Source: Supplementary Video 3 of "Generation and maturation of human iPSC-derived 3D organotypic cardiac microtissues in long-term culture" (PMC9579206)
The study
The authors differentiate human induced pluripotent stem cells towards the cardiac lineage in a flat layer, dissociate them on day 15 and let them aggregate without a scaffold in round-bottom low-attachment wells. They keep these microtissues in long-term culture and examine their cell types, structure, metabolism and responses to drugs.

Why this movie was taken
It belongs to a drug test on about day 50, using isoproterenol and verapamil. This is the control at the first time point (t=0), to be compared with a later control movie (t=1) and with the drug movies. Which vehicle, if any, is in the medium and which iPSC line was used are not stated for this file. Single view, transmitted light on a confocal microscope at 37 °C; no fluorescent marker, so grey levels show only how much light passes. The methods give recordings equivalent to 60 frames per second for 15 s; no clock is printed. Scale bar 200 µm.

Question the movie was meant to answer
Without drug, does the tissue move by itself, and if so where, how much and with what timing?

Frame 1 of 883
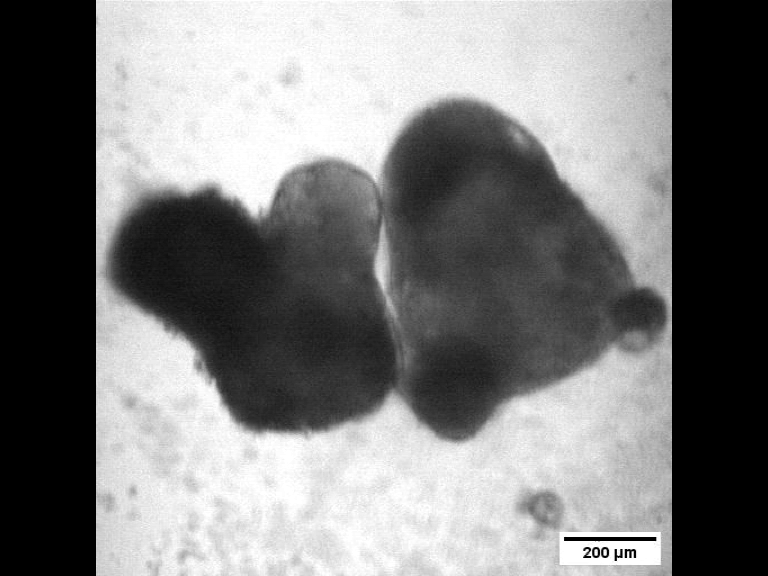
This is human cardiac tissue that built itself: iPSC-derived cells, dissociated on day 15, adhered to one another without a scaffold and by about day 50 form compact masses. In such cultures, cardiomyocytes are usually mixed with non-muscle cells such as fibroblast-like stroma, though nothing here labels cell type. Known from other work, immature cardiomyocytes often depolarise spontaneously; gap junctions pass the excitation on, L-type channels admit calcium, the sarcoplasmic reticulum releases more, and sarcomeres shorten until calcium is pumped away. Isoproterenol should drive this cycle through β-adrenergic receptors and verapamil should block its calcium entry, so this drug-free recording sets the baseline of site, amplitude and rhythm.

Two bodies, each roughly 600–750 µm across, lie against each other, either as two aggregates or as two parts of one. They touch or overlap at the shoulder of a translucent lobe, part below it around a lens-shaped cleft, and meet again lower down. Whether they are electrically coupled is unknown, but neonatal rat cardiomyocyte spheroids can fuse into one electrical unit within hours (PMC5929561). The left body has a very opaque, rough-edged arm and the translucent, thin-rimmed lobe, perhaps looser or fluid-filled tissue. The right one is smoother, with dense lobes and a small bud at its far side. Opacity reflects thickness and density, so it identifies neither muscle nor dead core. One frame cannot tell rest from contraction; this outline is only the reference.

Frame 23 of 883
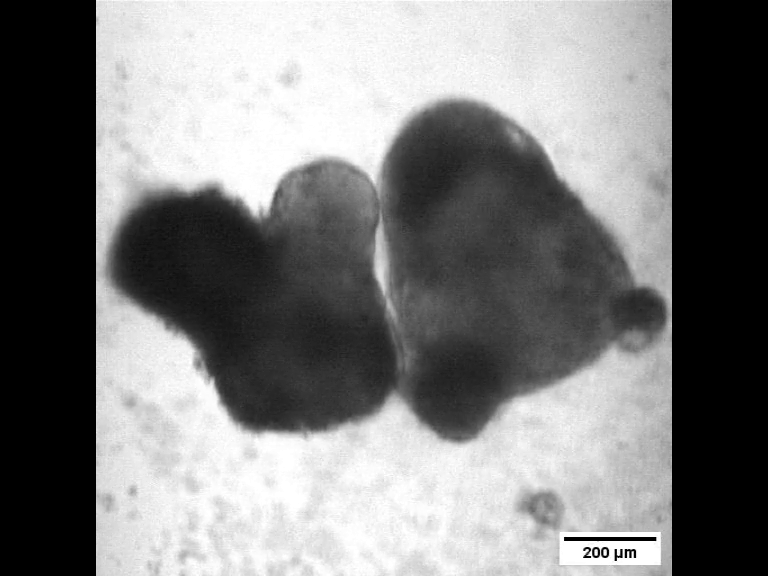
The whole left microtissue begins to contract after a quiet start, and its neighbour moves at the same moment. For about the first 0.3 s both bodies hold their outlines. Then, within about 0.07 s, the translucent lobe's wall facing the cleft draws inward by nearly 4 µm, the lobe's crown rounds up and the cleft widens. The opaque arm swings about 3 µm toward the lobe, and the flanks of the dense base push outward by 2–3 µm. The nearby debris stays still, which rules out drift of the whole field.

So sudden a start after rest fits cardiomyocytes excited together, with calcium entry and release letting myosin shorten the sarcomeres; neither voltage nor calcium is measured here. Lobe, arm and base set off nearly together, so the moving tissue cannot be narrowed to the lobe, which may contain muscle or merely yield as denser tissue pulls on it.

The right body's crown moves nearly 4 µm toward the lobe while its lower tip moves about 2.5 µm the other way. It may contract at the same time, or be levered round by the bulging base it touches. Relaxation has not been seen yet, so neither a complete beat nor a rhythm is established.

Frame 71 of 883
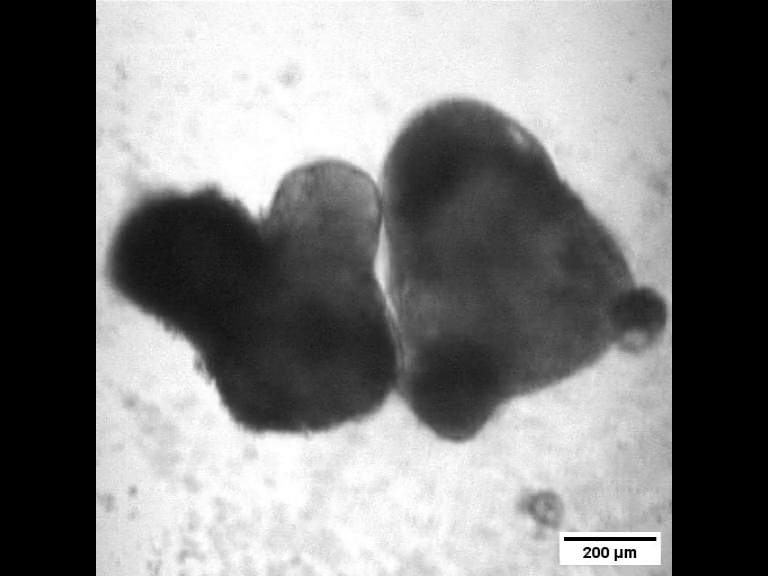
The left microtissue finishes its contraction and relaxes, so the movement is now a complete transient, consistent with a spontaneous heartbeat-like twitch. About 0.13 s after the previous frame, the translucent lobe's crown has dropped some 6 µm toward its base, while the wall facing the cleft is already moving back out. By then the opaque arm has swung about 5 µm toward the lobe and the base's far flank has bulged nearly 4 µm, so the body folds arm and lobe together while its base widens. Over roughly the next 0.25 s the crown, arm and base recover most of the way. The tissue then changes little for about 0.4 s, with no clear second contraction.

Such quick recovery fits cardiomyocytes clearing calcium, in other heart muscle mainly through SERCA and sodium–calcium exchange, so that myosin detaches and the stretched matrix springs back. The lobe's wall recovers first and the base's far flank last, about 0.1 s later, which suggests uneven tension or elastic recoil but does not show where excitation began.

The right body's crown swings about 4 µm toward the lobe and its lower tip about 5 µm away, then both return. Opposite shifts at its two ends look like a turn of the whole body, perhaps driven by the base bulging against its lower lobe. Its own beating remains unproven, and one cycle gives no rate.

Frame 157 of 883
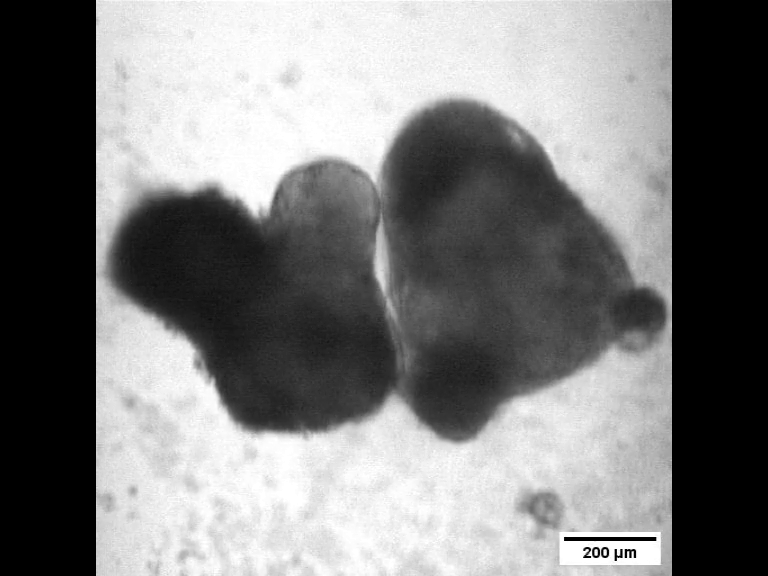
The left microtissue begins a second contraction after a long rest, so the first twitch was not a one-off. For about 1.4 s more both bodies hold their outlines, extending the pause to roughly 1.75 s. In the last 0.03 s or so, the translucent lobe's wall again pulls nearly 4 µm away from the cleft, its crown rounds up and the gap widens, much as in the first twitch. The opaque arm again starts toward the lobe and the base's flanks start outward. Onset to onset is about 2.25 s, or some 27 beats per minute if it persists; one interval cannot show regularity.

During the pause, pacemaker-like cardiomyocytes probably depolarise slowly, through HCN current and calcium cycling, until they fire. The same deformation returning suggests similar tissue is recruited each time.

The right body's crown has already moved almost 4 µm toward the withdrawing lobe, and its lower tip about 1.5 µm away. This repeated timing favours linked movement, but shared excitation, its own contraction and passive levering all remain possible.

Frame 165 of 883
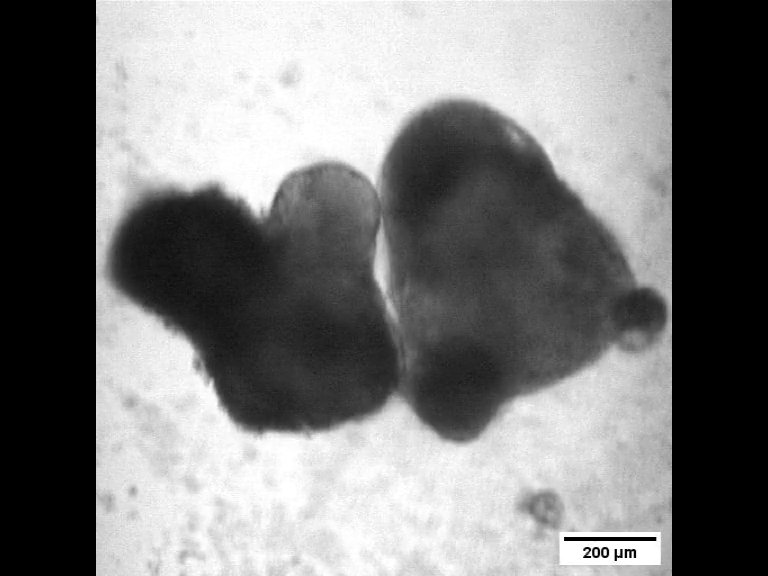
The left microtissue is carrying its second contraction into the phase where the translucent lobe shortens. Over about 0.13 s the lobe's crown sinks by roughly 6 µm toward its base, while its upper wall, which had drawn away from the cleft, edges back toward the right body. The first beat followed the same order, wall first and crown second, so the sequence looks reproducible. Meanwhile the opaque arm swings on to about 5 µm toward the lobe, and the base's flanks reach nearly 4 µm outward.

Sinking of the lobe with sideways bulging of the base is what nearly incompressible tissue does when pulled lengthwise, and the closing notch between arm and lobe suggests that muscle around their junction pulls on both. Cardiomyocytes there are probably still generating force, so the wall's return need not mean that all the muscle is relaxing. Recovery of the crown is not yet visible.

The right body's crown stays shifted toward the lobe while its lower tip travels on to almost 5 µm the other way. Tissue between the two moves in step, as if most of the body were turning by about one degree. That is simplest as passive levering by the bulging base beside its lower lobe, although contraction out of the plane could be hidden.

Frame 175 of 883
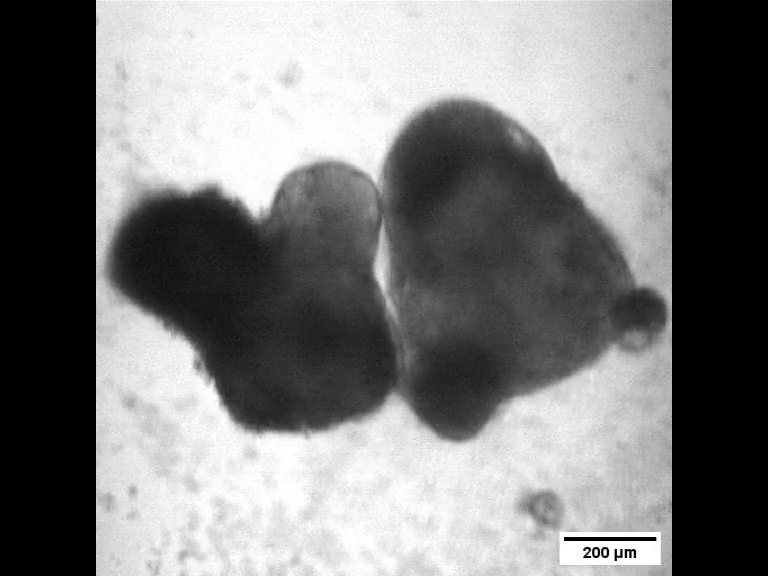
The left microtissue is now relaxing from its second contraction, the phase missing from the last note, so it has made two similar shorten-and-recover cycles. The translucent lobe's crown passes its low point, about 7 µm below its position at onset, and then rises by roughly 3 µm over 0.1 s. Its upper wall moves a further 2 µm or so toward the right body, the opaque arm swings back by about 3 µm and the base's flanks draw in. The lobe is regaining the broad, flatter-topped form it took after the first beat.

This smooth return probably reflects falling calcium: as pumps and exchangers clear it, fewer myosin heads stay attached, and stretched matrix and compressed cells push the tissue back to shape. Wall, crown, arm and base now reverse together, which suggests that force is dropping across the body as a whole, although passively released parts would look the same. The arm moves as much as the lobe, so it is either contractile or pulled by the tissue it joins.

The right body's crown and lower tip return by 2–3 µm in opposite directions, so its turn unwinds as its neighbour relaxes. Its own beating stays unresolved.

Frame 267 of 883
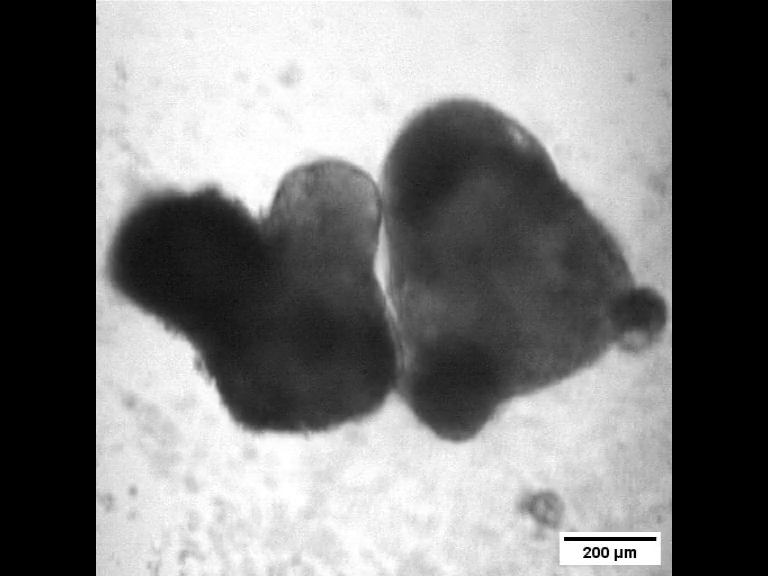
The left microtissue completes its recovery, rests, and at the very end probably starts its third contraction. Over about 0.25 s the translucent lobe regains the last few micrometres of crown height. It then keeps its broad form, with the cleft unchanged, for at least another second. Each earlier contraction and recovery lasted about half a second, so a beat of similar size is unlikely to have been missed.

This still interval is probably electrical and mechanical diastole: calcium stays low enough for the sarcomeres to remain relaxed while pacemaker-like cardiomyocytes drift slowly toward threshold. The stable resting shape after two beats argues against residual contracture or slow deformation.

In the last frame or so the lobe's wall leaves the cleft by just over 1 µm, and the opaque arm and the base's flank near the cleft begin to move by under 1 µm. Only about 1.9 s have passed since the second onset, so this beat comes some 0.4 s earlier than a repeat of the first interval would.

The right body shows no independent beat while its neighbour rests, and its crown begins to shift only at the same last moment. That favours linked movement, without separating electrical coupling from passive levering.

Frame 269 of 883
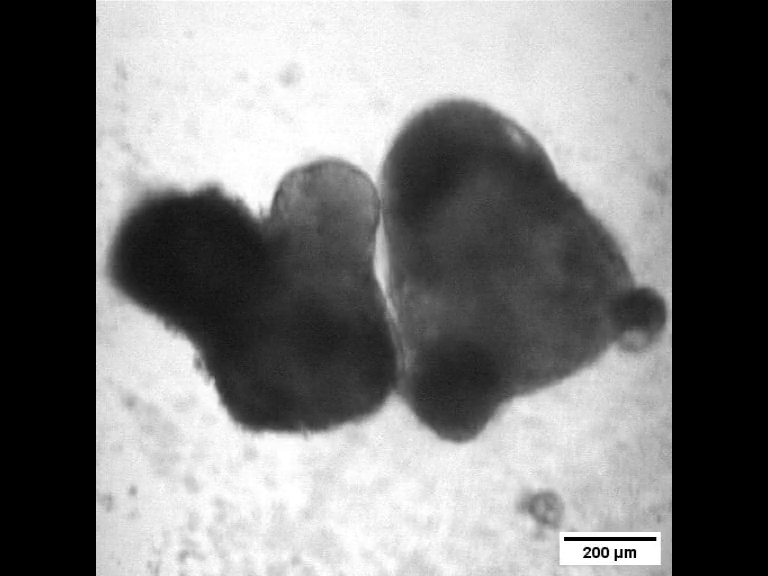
The left microtissue's third contraction is clearly under way, about 0.4 s sooner than the first interval predicted. Within about 0.03 s, the translucent lobe's wall withdraws further to nearly 4 µm from rest, its crown becomes rounder and the cleft widens. The opaque arm swings some 3 µm toward the lobe and the base's flanks push out by 2–3 µm. The second interval is about 1.9 s, against about 2.25 s for the first, so the mean is near 29 beats per minute and the spacing already varies by some 15–20%; two intervals cannot characterise that variability.

So abrupt a change after more than a second of rest suggests that a pacemaker site reached threshold and excited the coupled cardiomyocytes nearly together. The same deformation in all three beats fits a consistent activation or pulling pattern, but does not locate the pacemaker.

The right body's crown moves about 3 µm toward the lobe again, and its lower tip about 2 µm away. Its movement is linked in time to its neighbour's, but still without proof of electrical coupling.

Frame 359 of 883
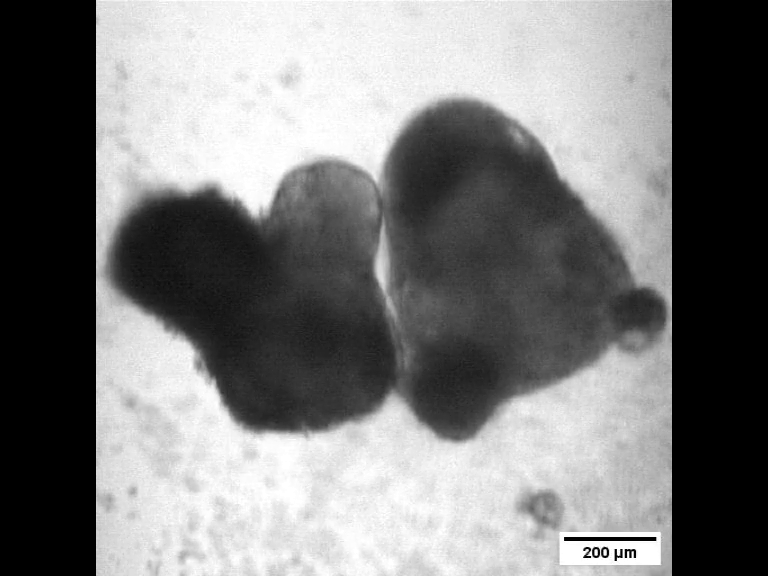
The left microtissue completes its third contraction and returns to rest, repeating the sequence of the first two beats. About 0.25 s after the last note, the translucent lobe's wall has moved back toward the right body while its crown sits some 3–5 µm lower. By about 0.5 s most of the crown height is back, and for the remaining second the lobe keeps its broad, flat-topped form.

Three similar shorten-and-recover cycles suggest that each action potential recruits much the same cardiomyocytes and that they clear calcium fully between beats; neither is measured here. No extra or early beat interrupts this diastole, so the pacemaker cells are probably still drifting toward threshold. If the rhythm holds, the fourth beat is due in roughly 0.3–0.6 s.

The right body's upper flank shifts back a few micrometres as the lobe broadens, then stays quiet. It still shows no beat of its own timing, which fits passive pushing as well as coupling.

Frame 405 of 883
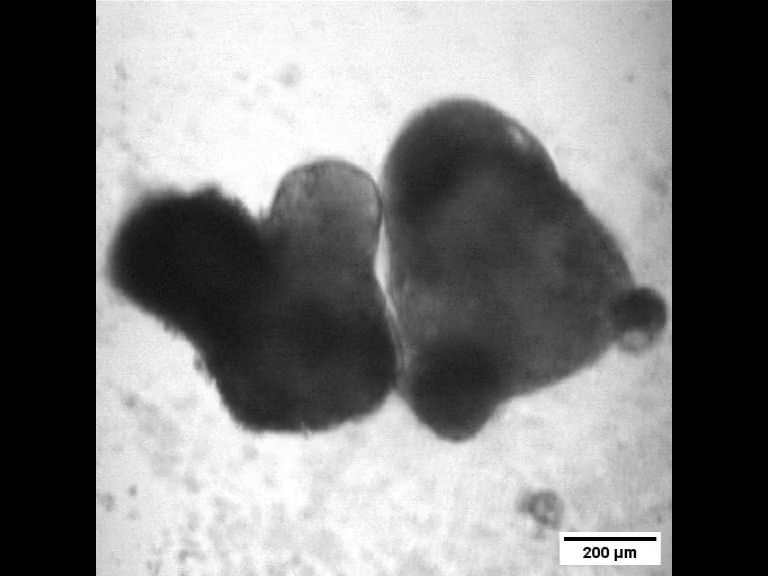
The left microtissue stays relaxed through almost all of this interval, so its fourth beat comes later after the third than the third came after the second. For another 0.75 s or so, the translucent lobe keeps its broad resting outline and the cleft keeps its width. The right body is equally quiet. A contraction lasting about half a second would not have been missed.

About 2.3 s have passed since the third onset, well beyond the second interval (about 1.9 s) and close to the first (about 2.25 s). The fourth beat, which I expected within 0.3–0.6 s, has not clearly come, so the rhythm is less regular than I suggested. Pacemaker-like cardiomyocytes probably reach threshold at different times from beat to beat, as small fluctuations in channel opening and calcium release alter their slow depolarisation. Any drug effect on rate must exceed this drug-free variation.

In the very last frame the lobe's wall edges away from the cleft by a little under 1 µm, perhaps the first sign of the next contraction. If it is not, a failure to excite the surrounding muscle remains possible, since voltage is not measured.

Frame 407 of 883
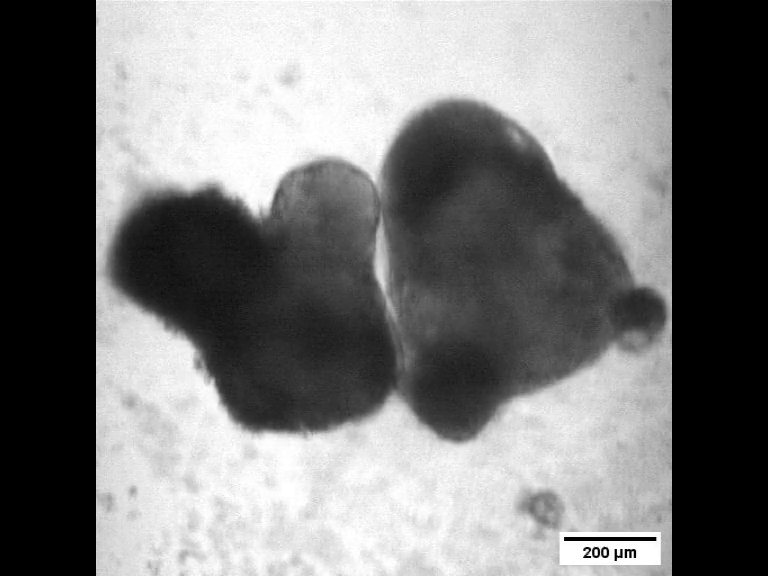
The left microtissue starts its fourth contraction, so the beat was delayed rather than dropped. Within about 0.03 s, the translucent lobe's wall draws back from the cleft by about 3 µm, its crown rounds up and the gap widens. The opaque arm swings 2–3 µm toward the lobe and the base's flanks push outward by about 2 µm. The same opening movement as in earlier beats suggests that much the same muscle is recruited.

The third interval is about 2.3 s, roughly a quarter longer than the second and close to the first. A missed excitation should have given a gap nearer 4 s, so the failure I raised last time is now unlikely. Variation in how fast pacemaker-like cells reach threshold probably explains it. Three intervals average about 2.1 s, or 28 beats per minute.

The right body's crown moves over 3 µm toward the lobe while its lower tip moves almost 2 µm the other way, as if the body were turning. It sets off within a frame or two of its neighbour, too close to tell near-simultaneous contraction from immediate mechanical levering; coupling remains unproven.

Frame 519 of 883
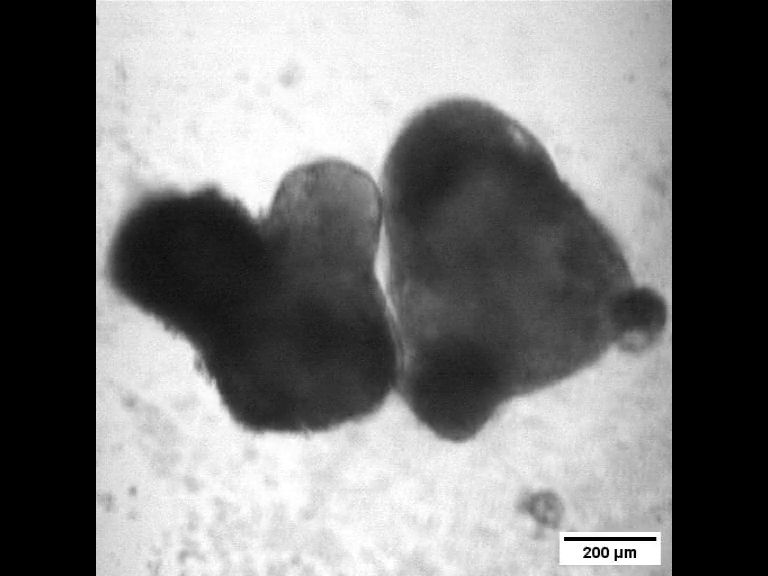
The left microtissue completes its fourth contraction and settles into diastole again, with no sign yet of a fifth. About 0.3 s after the last note, the translucent lobe's wall has returned toward the right body while its crown still sits a few micrometres low. By about 0.6 s the crown has recovered, and the lobe holds its broad resting form for the remaining 1.2 s or so.

The late beat therefore relaxed much like the earlier ones. That fits variation in pacemaker timing, with calcium handling and force in the muscle little affected, although neither is measured. About 1.9 s have passed since onset, already near the shortest earlier interval, so the fifth beat should come within roughly half a second if the range holds.

The right body's crown moves back a few micrometres from its position at beat onset, then stays still. Reversal with its neighbour's beat shows that this movement belongs to the cycle and is not drift, but it still does not separate coupled contraction from passive tilting.

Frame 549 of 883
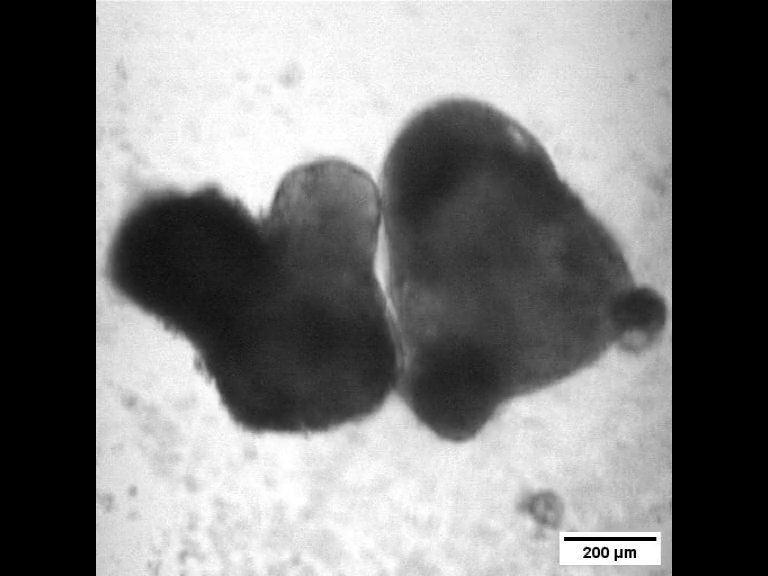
The left microtissue rests for most of this half second, then probably begins its fifth contraction. The translucent lobe and cleft hold their form until the last frame or two. Then the lobe's crown rounds slightly and its wall moves away from the cleft by about 2–2.5 µm, while the opaque arm starts toward the lobe and the base's flanks start outward, each by about 1 µm.

The lobe's wall has moved furthest at this earliest moment, but arm and base are already moving too. Such a near-common start fits muscle excited almost together, and a thin, compliant lobe may simply yield more to the first tension. It does not show which part contracts first.

If this is the onset, the fourth interval is about 2.4 s, close to the third. The four average about 2.2 s, or roughly 27 beats per minute. Pacemaker-like cells are probably reaching threshold a little later than in the early beats, too few to call a trend.

The right body's crown moves about 1.5 µm toward the lobe at the same moment, ahead of its lower tip, so its movement remains linked but not explained.

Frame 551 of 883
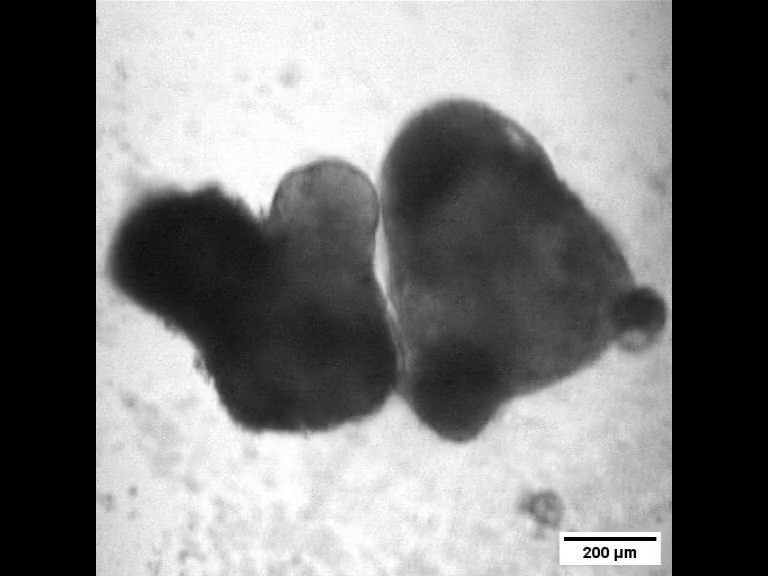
The left microtissue is now clearly in its fifth contraction, confirming the onset I called probable in the last note. Within about 0.03 s, the translucent lobe's wall withdraws a further 1.5 µm, to about 4 µm from rest, its flat crown becomes a dome and the cleft widens. Over the same time the opaque arm swings to more than 4 µm from rest, toward the lobe, and the base's flanks bulge about 3 µm outward. The fourth interval stands at about 2.4 s.

The lobe's opposite wall does not draw inward to match, and may edge slightly toward the arm. The lobe thus seems partly to lean toward the arm, away from its neighbour, instead of squeezing evenly from all sides, while the arm swings to meet it. That suggests uneven pull, probably from cardiomyocytes around the junction of lobe, arm and base, although muscle within the lobe wall remains possible.

The right body's crown is now about 4 µm nearer the lobe while its lower tip has moved some 3 µm the other way, as in the fourth beat. This repeated opposite movement fits the body being turned, but near-simultaneous contraction of its own is not excluded.

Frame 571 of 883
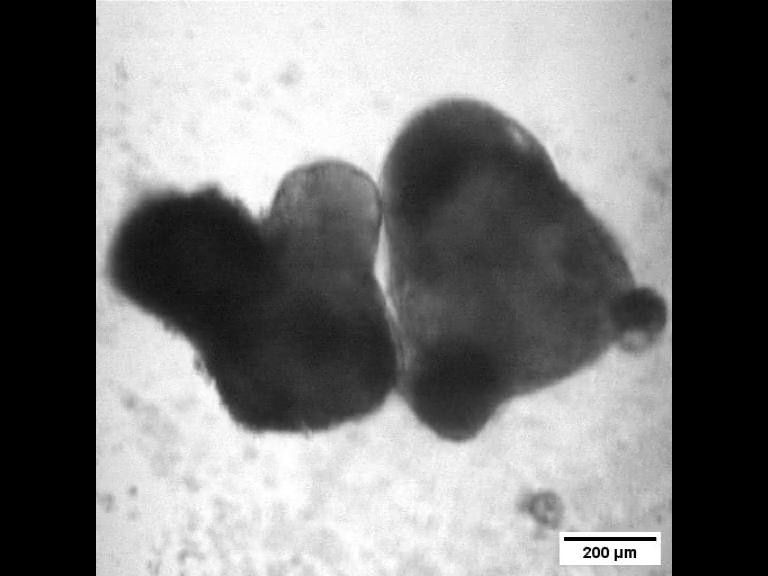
The left microtissue passes peak shortening in its fifth beat and is well into relaxation. Over roughly 0.1–0.15 s the translucent lobe's crown sinks by about 6 µm while its wall at first stays withdrawn. The wall then moves back toward the right body by some 3 µm, and the crown climbs again, though it still sits 1–2 µm low. The opaque arm and the base's flanks, displaced by 4–5 µm at their furthest, are also returning.

The crown's low point is a rounded minimum, not a held plateau. Calcium is probably already being cleared near peak force, so detaching myosin and elastic recoil take over smoothly. The timing resembles the earlier beats despite the longer interval before this one, so here too the variation seems to lie in pacing more than in contraction kinetics. This relaxation speed is also a useful baseline: in other heart muscle, β-adrenergic drive speeds it by relieving phospholamban's brake on SERCA (PMC8333238).

The right body's crown moves about 3 µm back from the lobe and its lower tip returns too. Its turn thus unwinds as its neighbour relaxes, which fits passive levering as well as a relaxation of its own; coupling remains unresolved.

